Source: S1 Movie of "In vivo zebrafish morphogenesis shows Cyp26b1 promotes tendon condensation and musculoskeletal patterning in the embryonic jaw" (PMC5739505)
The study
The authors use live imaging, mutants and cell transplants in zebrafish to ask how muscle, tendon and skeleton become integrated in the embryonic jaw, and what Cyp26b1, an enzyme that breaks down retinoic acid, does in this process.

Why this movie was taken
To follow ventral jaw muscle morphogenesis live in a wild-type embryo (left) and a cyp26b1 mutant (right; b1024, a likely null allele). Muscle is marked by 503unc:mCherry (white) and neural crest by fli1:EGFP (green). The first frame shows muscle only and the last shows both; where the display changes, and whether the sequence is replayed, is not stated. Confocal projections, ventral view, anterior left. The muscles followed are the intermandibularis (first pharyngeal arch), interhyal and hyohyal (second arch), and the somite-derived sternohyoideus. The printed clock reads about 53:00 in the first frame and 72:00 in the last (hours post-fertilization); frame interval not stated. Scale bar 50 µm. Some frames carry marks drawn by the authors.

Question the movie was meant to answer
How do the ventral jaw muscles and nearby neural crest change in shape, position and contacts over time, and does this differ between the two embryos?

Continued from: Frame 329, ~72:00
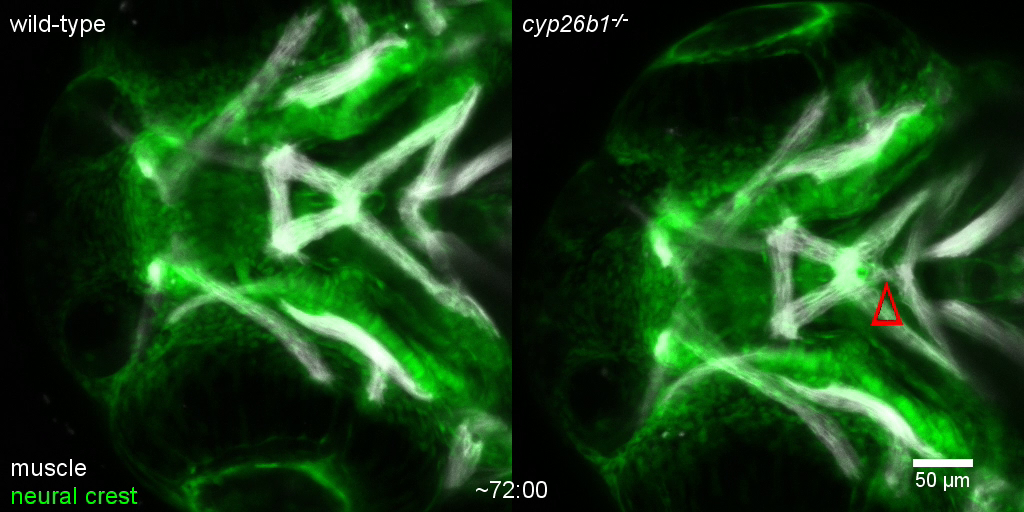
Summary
The ventral jaw muscles form a chain that works only when left and right fibres find the right midline anchors, which neural crest supplies as tendon. At ~53:00, short, loose intermandibularis and interhyal fibres lie within crest mesenchyme in both embryos. In the wild type, their tips are about 12 µm apart at ~55:00, bridge by ~58:00 and form a tight hub by ~61:10. The mutant starts with sparser fibres and tips about 30 µm apart, and bridges its hub about two hours later, at ~60:20. Wild-type hyohyals meet at ~62:00–63:00; the mutant's are thinly linked by ~63:00 and continuous only by ~65:20. From then to ~72:00 the wild-type framework advances and the interhyals lengthen in both embryos, probably as growing cartilage draws out anchored fibres, though drift contributes. The wild-type hyohyals become a smooth chevron. The mutant's become a bent strap whose knotted apex is tied to the hub by extra fibres. The second pass replays these hours with crest added.

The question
The movie answers this partly. Muscle shape, position and timing are clear: wild-type fibres straighten, converge, join at the midline and elongate. The mutant makes the same muscles, but its hub converges late, its interhyals end shorter (about 90–120 against 145–150 µm), and an abnormal bridge forms between hub and hyohyals: a spur from ~61:40, fibres from the hyohyal side from ~65:20, joined from ~67:30–69:00 to the end (open arrowhead). Its persistence argues against simple delay, though later repair was not followed. Crest surrounds the muscles in both embryos, so gross crest loss is unlikely. True contacts, tendon identity and the cause remain unresolved here: projections cannot show attachment, fli1:EGFP also marks vessels and shows tenoblasts poorly, bright muscle hides EGFP in the hub, and only one embryo per genotype is shown. The study's companion movie, with tenoblasts labelled, helps: they condense at the control hub and hyohyal join, but in a cyp26b1 knockdown stay spread out, and the hub does not close.

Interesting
1. The mutant hub recovers, and even the hyohyals join, but the two junctions become wrongly tied together. Tenoblasts that fail to separate into two compact groups could leave anchors between them. I am fairly sure of the bridge in this embryo and unsure of the cause. Timed retinoic acid or Cyp26 inhibitor treatment, imaged with a tendon reporter such as scxa, would test it.

2. A small fli1:EGFP-positive ring lies just behind the wild-type hub and travels forward with it; the mutant has a smaller one, in the gap beside its abnormal fibres. It may be a hypobranchial vessel, or tendon cells around a gap. The shared movement is clear; identity is uncertain. An endothelial reporter such as kdrl, with optical sections, would decide.

3. From ~64:50 to 72:00, pairs of eye muscles in both embryos come end to end near the front of the crest field, and one of each pair becomes very bright in the muscle reporter at that end. They may be oblique muscles reaching a shared anterior origin. The meeting is clear in projection; the reason for the brightness is a guess. Tendon and sarcomere markers would distinguish attachment from fibre bunching.

